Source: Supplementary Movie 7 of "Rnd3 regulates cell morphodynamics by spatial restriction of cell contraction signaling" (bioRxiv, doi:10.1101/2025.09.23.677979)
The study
The authors switch Rho-family GTPases on quickly with light or chemicals in living, cultured human A431 cells, and measure how other members of the signalling network respond. Rac1 is known to promote cell protrusion.

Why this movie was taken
It tests for crosstalk from Rac1 to Rnd3. The cells express photoactivatable Rac1 (PA-Rac1), a constitutively active Rac1 held inactive until 445 nm light releases it. Left panel ("Control response"): a control fluorescent protein without Rnd3 (given in the methods as mCherry). Right panel ("Rnd3 response"): mCitrine-Rnd3 at low expression, in a different cell. Both are greyscale TIRF images, which show mainly signal at or near the membrane attached to the glass; Rnd3 at the plasma membrane is taken as active. Frames are 5 s apart; the clock runs from -02:30 to 08:10 (min:s), with zero presumably the start of illumination. When the light goes off is not marked in the frames seen. Scale bar 10 µm.

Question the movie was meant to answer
Does the Rnd3 signal at the attached membrane change when Rac1 is photoactivated, compared with the control, and if so, when and where?

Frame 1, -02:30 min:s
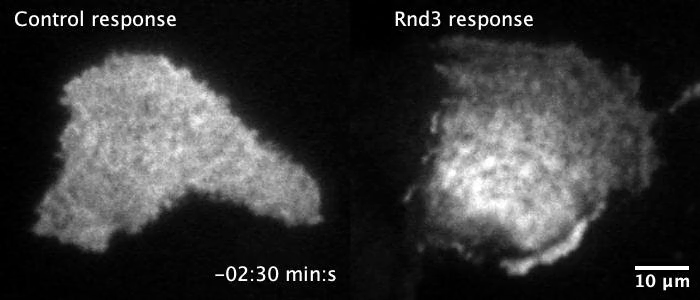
The system is the Rho-family network that balances protrusion against contraction in A431 cells. Active Rac1 normally drives branched actin assembly through WAVE and Arp2/3, pushing out lamellipodia. Rnd3 is an atypical relative: it barely hydrolyses GTP, so in other work its activity is set largely by amount and location. Its farnesylated tail holds it at the plasma membrane, where it opposes RhoA through p190RhoGAP and ROCK1; phosphorylation and 14-3-3 binding draw it into the cytosol. Light at 445 nm will unmask PA-Rac1, testing whether Rac1 shifts Rnd3 onto or off the membrane.

Both cells are still in the dark, well spread and at baseline. The control cell's mCherry is nearly uniform across its footprint, as expected for a protein simply filling the cytoplasm near the glass. Rnd3 is already at or near the attached membrane before Rac1 is switched on, but unevenly: it is mottled and strongest beneath one side of the cell, weaker in the broad sheet opposite, and concentrated in a narrow strip along the edge. A dark gap separates that strip from the cell body, probably where membrane lifts from the glass. Closer contact or folded membrane could also brighten these areas, so the pattern alone does not prove local Rnd3 enrichment.

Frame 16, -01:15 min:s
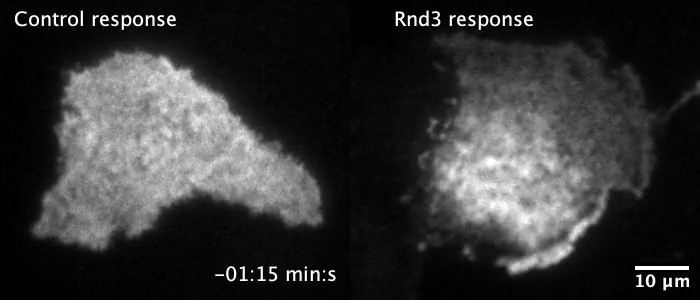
The Rnd3 cell is remodelling its edge in the dark, so these changes cannot be a response to the coming light pulse. Its broad sheet gradually loses its mottling and becomes more even and about an eighth dimmer, while a thin Rnd3-rich rim sharpens along the sheet's outer margin. The cell is probably flattening this region into a thinner lamella with a folded or ruffling border, driven by its own Rac1 and actin. The rim could therefore reflect extra membrane at the edge rather than Rnd3 recruitment. On the opposite side, small beads and loops at the margin rearrange, perhaps small ruffles or retracting membrane.

Beneath the cell body, Rnd3 stays high and its patches shift, but its mean level also slips by about 7%, so some of the decline is shared across the footprint. Slight bleaching or early settling of the cell could contribute. The bright strip persists. The control cell hardly changes in outline or mCherry level. Rnd3's baseline is thus uneven and drifting, and a Rac1 effect will have to stand out from it in speed or size.

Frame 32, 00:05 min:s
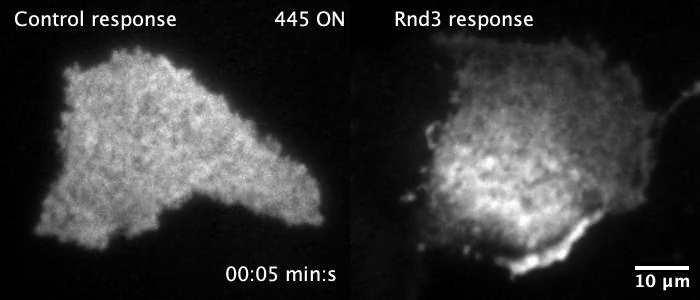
The 445 nm light has only just come on, so PA-Rac1 should be starting to unmask: its LOV domain opens within seconds, but protrusion driven by Arp2/3 needs longer to show. Neither cell shows a clear response yet, and nearly everything that changed over this interval did so in the dark.

Rnd3's earlier decline has now run out. Beneath the body its mean level holds within about 2%, and the zone of strong signal keeps its size; it only shifts slightly, thinning by about 9% on the side toward the sheet and brightening a little nearer the strip. The sheet loses a few percent more, mostly before -00:40. The strip becomes narrower and brighter with a bright knot, probably from membrane folding or pressing closer to the glass, though local Rnd3 gain is possible. The sheet's rim is now less distinct, which supports a transient ruffle rather than stable Rnd3 recruitment, and a small lobe of sheet fills the corner beside the strip, so the cell can protrude without the light.

The control cell keeps its outline and even mCherry level. The minute before illumination therefore gives a nearly steady Rnd3 baseline, against which a Rac1 effect should stand out.

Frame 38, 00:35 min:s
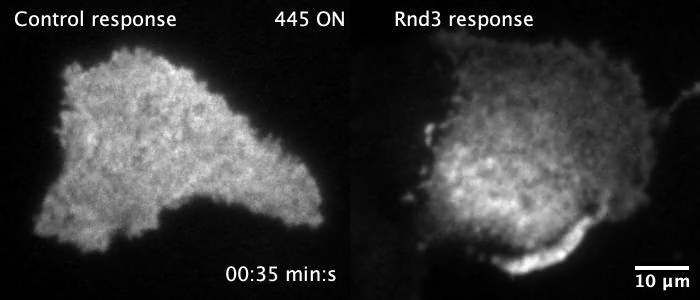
Rnd3 has begun to leave the attached membrane, or its membrane has begun to leave the glass, within half a minute of Rac1 being unmasked. After holding nearly steady for the last minute of darkness, the signal beneath the body starts to fall about 10 to 15 s after light-on and is already some 14% lower. The sheet loses about 5%, while the control cell's mCherry stays within 2%. The sudden break from a flat baseline points to the light, and so probably to active Rac1, rather than to earlier drift.

A direct effect of 445 nm light on mCitrine is possible, but a gradual onset is unlike simple photoswitching, and the marginal strip hardly dims. In other work, phosphorylated Rnd3 is pulled off the plasma membrane by 14-3-3 and inactivated [PMC3690454]; a similar release could act here, although nothing in view reports it.

The strip loses its knots and becomes broader and more even, as if folded membrane were spreading against the glass, and the small membrane loop on another margin closes into compact beads. Both areas were remodelling in the dark. The control cell grows finer, spikier projections along its narrow lobe, perhaps an early Rac1 effect.

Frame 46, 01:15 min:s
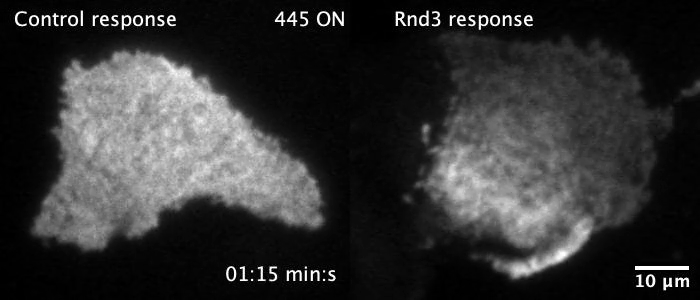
Rnd3 keeps falling at the attached membrane while Rac1 is active: beneath the body it is now about 28% below its level just before light-on, twice the loss seen at 00:35. The loss is deepest under the middle of the body, at about a third, and mild along the bright margin of the zone, so the zone shrinks toward one side and a dark bay cuts into its border. The sheet has lost about 13%. Control mCherry stays within 3%, so this is no general loss of signal at the glass in illuminated cells. Release of Rnd3 from the membrane probably explains it best, though the body's membrane lifting from the glass would look similar.

The Rnd3 cell also pushes modestly at its thin side: the edge facing the neighbouring thin process bulges toward it late in the interval, and faint folds appear along the adjacent margin, probably Rac1-driven lamellipodium growth. Most of the Rnd3 loss so far came before this growth, and the new edge stays as dim as the sheet behind it. The marginal strip loses its thin link toward the sheet, ends bluntly, then dims toward that end.

The control cell's spiky projections largely smooth away, perhaps filled in by lamellipodial actin.

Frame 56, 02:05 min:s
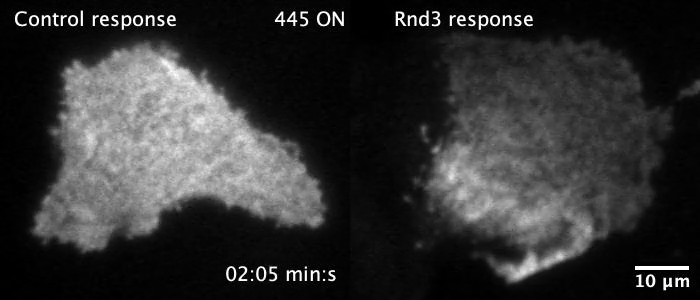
Both arms of the Rac1 response are now visible: protrusion at the edges and less Rnd3 at the attached membrane. From about 01:40 the control cell extends thin, curved folds beyond its long outer edge. On the narrow lobe, one forms an arc around a dark gap that then largely fills, leaving a bulge, probably a lamellipodium or ruffle reaching over the glass and then settling onto it. Its footprint grows by about 3% while its mCherry stays steady.

In the Rnd3 cell, signal beneath the body drops to about 38% below its pre-light level, and by about 44% under the middle of the body, but the fall is slowing. The strong zone thins toward the cell margin, while the far sheet has stopped dimming. Such uneven loss is unlike uniform bleaching, and the cell has spread far too little for the same Rnd3 to be merely diluted over more membrane. Membrane lifting beneath the body remains possible.

The marginal strip straightens along its outer side, buckles into an inward spur, and narrows as its sheet-side end curls back toward the body. That suggests a ruffle folding or partly lifting from the glass, though local Rnd3 loss could contribute; this structure was already remodelling before the light.

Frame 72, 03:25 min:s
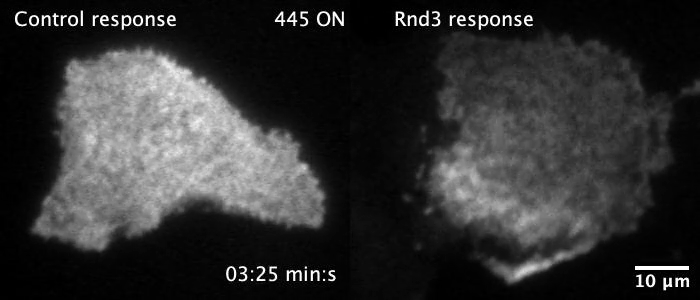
Photoactivated Rac1 is probably now driving ruffling in both cells, and Rnd3 beneath the body approaches a new, lower steady level, about 43% below that before light-on. The fall has nearly stopped although the 445 nm light is still on, as expected if loss from the membrane now balances return, and unlike bleaching at a constant rate. The strong zone has shrunk to a crescent roughly a quarter of its pre-light area. The far sheet does the opposite: it regains most of its loss during illumination, so the response differs between regions of one cell.

The Rnd3 cell's margin facing the neighbouring process develops folds and loops enclosing dark gaps, and rounded lobes appear from about 02:45 along the edge beside the crescent. The lobes outline slightly brighter than the sheet, as doubled membrane would, so they need not mean recruitment. The control cell behaves similarly: arcs lift along its upper edge and fill within about half a minute, and its narrow lobe pushes out a bulge late on, while mCherry stays steady.

The strip's inward spur is absorbed after about 03:00, leaving a thin, smooth band, with the dark gap behind it extending toward the sheet. That supports ruffle folding and flattening over local Rnd3 gain.

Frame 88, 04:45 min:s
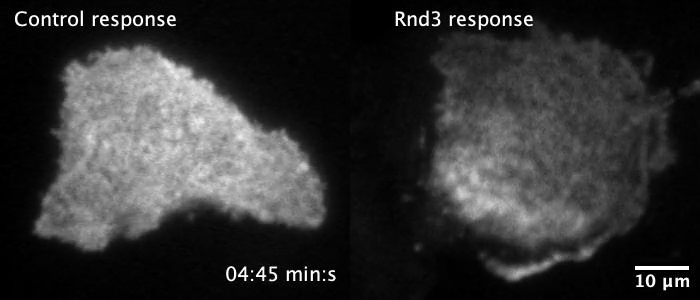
The 445 nm light goes off between 04:05 and 04:10, and Rnd3 begins to return to the attached membrane soon afterward. Beneath the body it sits at its lowest level, about 43% below that before light-on, until roughly 04:15, then climbs to about 40% below at 04:30 and 35% below at 04:45. The crescent broadens and brightens along its body side, a rise well beyond ordinary patch shifting. A delay of some 20 s fits PA-Rac1 closing and its downstream signal decaying before Rnd3 rebinds. A signal that follows the light both down and up is unlikely to be spontaneous drift or irreversible bleaching, though membrane settling back onto the glass could follow Rac1 too. Control mCherry stays steady.

Actin already assembled outlasts the light, and the Rnd3 cell's footprint is near its largest. It fills the notch in its margin above the crescent, mostly after 04:05, probably as a lamellipodium settles onto the glass. A membrane loop, probably a ruffle, appears at the sheet's far corner by 04:05 and persists, while folds remain on the side facing the neighbouring process. The gap behind the marginal strip lengthens toward the sheet, consistent with lifted membrane. The control cell's bulge smooths.

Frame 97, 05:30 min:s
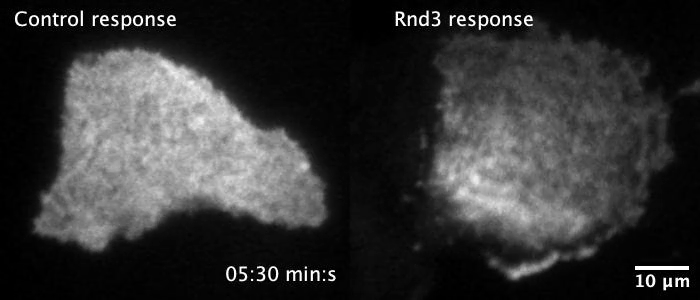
Rnd3 is now returning quickly beneath the body, more than a minute after the light went off. The deficit shrinks from about 35% to 21% of the pre-light level, so roughly half of what was lost under active Rac1 is back. The crescent brightens into a band along the margin, and mottled signal spreads into the previously dim body, where the loss was deepest. The far sheet gains a few percent as well, so the return is strongest under the body but not confined to it. Rnd3 rebinding as Rac1 switches off fits best; membrane settling closer to the glass would look similar.

Ruffling that Rac1 had probably been driving begins to wind down. In other cells carrying PA-Rac1, lamellipodia and ruffles recede promptly after blue light stops [PMC4029798]. The control cell loses many small bumps along its long outer edge and ends with a smoother outline, while its mCherry stays steady. In the Rnd3 cell, the loop at the sheet's far corner shrinks but is still open at 05:30, and folds remain on the side facing the neighbouring process. The marginal strip instead thins and becomes beaded, probably as its fold retracts or lifts.

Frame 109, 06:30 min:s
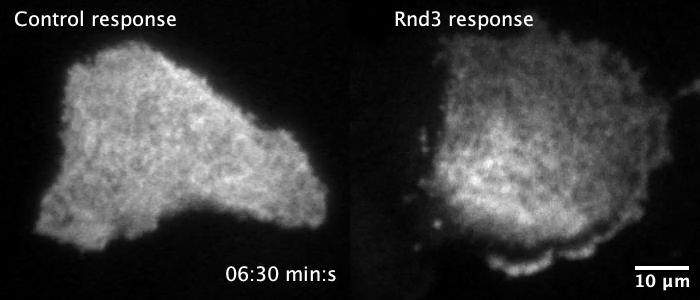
Rnd3 continues to return, more than two minutes after light-off: beneath the body it is now only about 9% below its pre-light level. The bright marginal band broadens inward into a mottled patch that persists while its bright spots rearrange. The far sheet, though still much dimmer than the body, also gains and now exceeds its pre-light level by about 16%, so the rise extends across the footprint, with the body regaining most because it lost most. This mirrors the fall under light and supports reversible loss of membrane Rnd3 while Rac1 is active. Renewed membrane contact could contribute, but control mCherry changes by only a few percent.

The protrusions retreat. The loop at the sheet's far corner collapses to a stub by about 05:55, the sheet's outer corner beside the beaded margin draws in slightly, and the Rnd3 cell's footprint shrinks by about 2%. The marginal strip separates from about 06:00 into scalloped arcs, and the dark gap behind it stays open, probably as the ruffle folds between attachment points. The control cell pulls in one upper corner and roughens its nearby edge, perhaps as protrusion yields to retraction.

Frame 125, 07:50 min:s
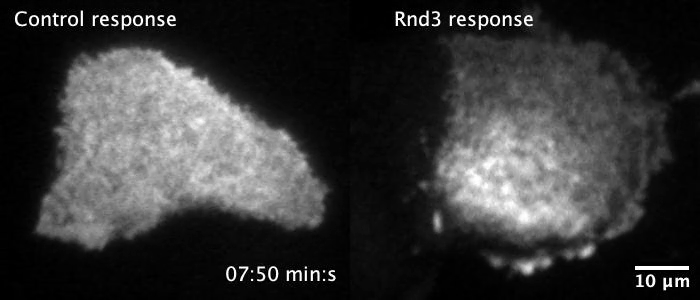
Rnd3 completes its return beneath the body, more than three and a half minutes after light-off: its mean level is now within about 1% of that just before illumination. The gain has slowed as it nears that level, which looks like recovery to a set point rather than a new wave of recruitment. The far sheet gains only slightly more and remains about 18% above its pre-light level. Several of the brightest spots beneath the body hold nearly the same place, perhaps stable Rnd3 binding sites or sites of closer membrane contact. As most PA-Rac1 should have closed long before, the slow tail probably reflects downstream steps, such as dephosphorylation and rebinding of Rnd3, rather than Rac1 itself.

The marginal strip breaks from scalloped arcs into bright beads, and an isolated bead on the adjacent margin lengthens and brightens. These are probably parts of folded membrane touching the glass at intervals, rather than new Rnd3. The Rnd3 cell's footprint keeps shrinking slightly. The control cell fills the notch beside its narrow lobe, so some edge protrusion continues, but its mCherry shows no comparable rise.

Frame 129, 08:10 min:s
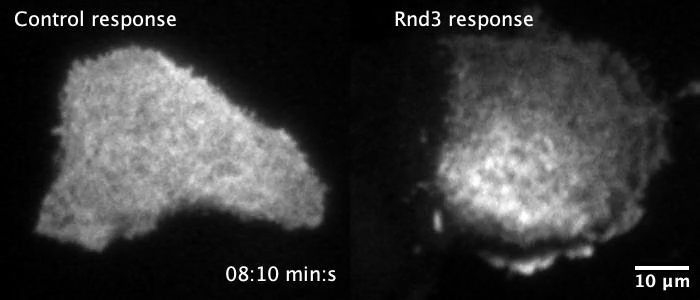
Rnd3 holds its recovered level beneath the body at the end of the recording, with at most a 1 to 2% further gain in these 20 s. It now sits at about the level seen just before light-on, though still some 6% below the first frame. Several of its brightest spots stay nearly in place while the mesh between them shifts, so this membrane region is retaining Rnd3, or close contact with the glass, rather than flashing briefly. The far sheet stays well below the body but above its own pre-light level.

In the marginal strip, neighbouring beads join into short, smoother arcs by 08:10, so the fold is still continuous enough to spread and reseat on the glass, though the dark gap behind it remains. The control cell keeps its outline and mCherry level.

Overall, Rnd3 at the attached membrane falls within seconds to minutes of Rac1 photoactivation, settles at a lower level, and returns after light-off, while the control's mCherry does not follow. That fits active Rac1 reversibly lowering membrane Rnd3. One cell, with no membrane-bound reference in it, cannot fully exclude a change in contact beneath the body.

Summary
Rac1 drives branched actin assembly and protrusion, while membrane-bound Rnd3 opposes RhoA-driven contraction. In the dark, Rnd3 is concentrated beneath the cell body. It slips by about 7% there by -01:15, then holds nearly steady until light-on at 00:00. Within 10 to 15 s of light it starts to fall: about 14% by 00:35, 28% by 01:15, 38% by 02:05, then a plateau near 43% from 03:25. The loss is deepest under the middle of the body; the far sheet loses only about 13% and regains most of this during illumination. Edge activity follows: the Rnd3 cell bulges after about 01:00, both cells form folds and lobes from about 01:40, and the Rnd3 cell's footprint grows by about 5%.

The light goes off between 04:05 and 04:10. Rnd3 beneath the body begins to rise from about 04:15 to 04:30, is half recovered near 05:30, and is back at its pre-light level by about 07:50. Ruffles and loops recede meanwhile. Control mCherry stays within about 3% over most of its footprint.

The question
Yes. Rnd3 signal at the attached membrane falls when Rac1 is photoactivated, mainly beneath the cell body, starting within 10 to 15 s and levelling after about three minutes, and it recovers after light-off. The control shows no such change. Compare 00:00, 00:35, 01:15, 03:55, 05:30 and 08:10. The sharp break from a flat baseline, the plateau under constant light and the near-complete recovery argue against drift and bleaching. The fall largely precedes the cell's small expansion, so dilution cannot explain it. This fits active Rac1 reversibly inhibiting Rnd3 at the membrane. An effect of 445 nm light on mCitrine is unlikely, because the marginal strip barely dims at first and the sheet brightens while the light is still on. The study's companion movie, where a dimerizer rather than light perturbs Rac, points the same way: Rnd3 falls by about 15% and returns after reversal, although its control also drifts down by some 10%. What remains open is whether membrane lifting beneath the body contributes, as cytoplasmic mCherry in another cell cannot exclude it, and whether Rac1 acts directly.

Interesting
Rnd3 is lost most beneath the middle of the body and least along one margin, and the far sheet ends about 17% above its pre-light level. I am confident of the pattern, unsure of its cause. Phosphorylation by ROCK1 or PKC, followed by 14-3-3 binding, moves Rnd3 off the membrane in other work [PMC3690454], so local kinase activity could set where it leaves. Phosphorylation-site mutants, imaged with a membrane-anchored reference and a RhoA sensor in the same cell, would test this.

The fall settles with a time constant of about 70 s and the recovery is roughly twice as slow. Rac1 shutdown, dephosphorylation or rebinding could limit the return; I have moderate confidence that it is downstream of Rac1. Varying the light dose and using a light-insensitive PA-Rac1 would separate these and exclude light itself.

The bright marginal strip thins, breaks into beads and partly rejoins by 08:10, beside a persistent dark gap. A ruffle folding between attachment points is moderately likely, but remodelling began in the dark, so light need not drive it. Three-dimensional membrane and actin imaging, with Arp2/3 inhibition, would test the structure and Rac1's role.

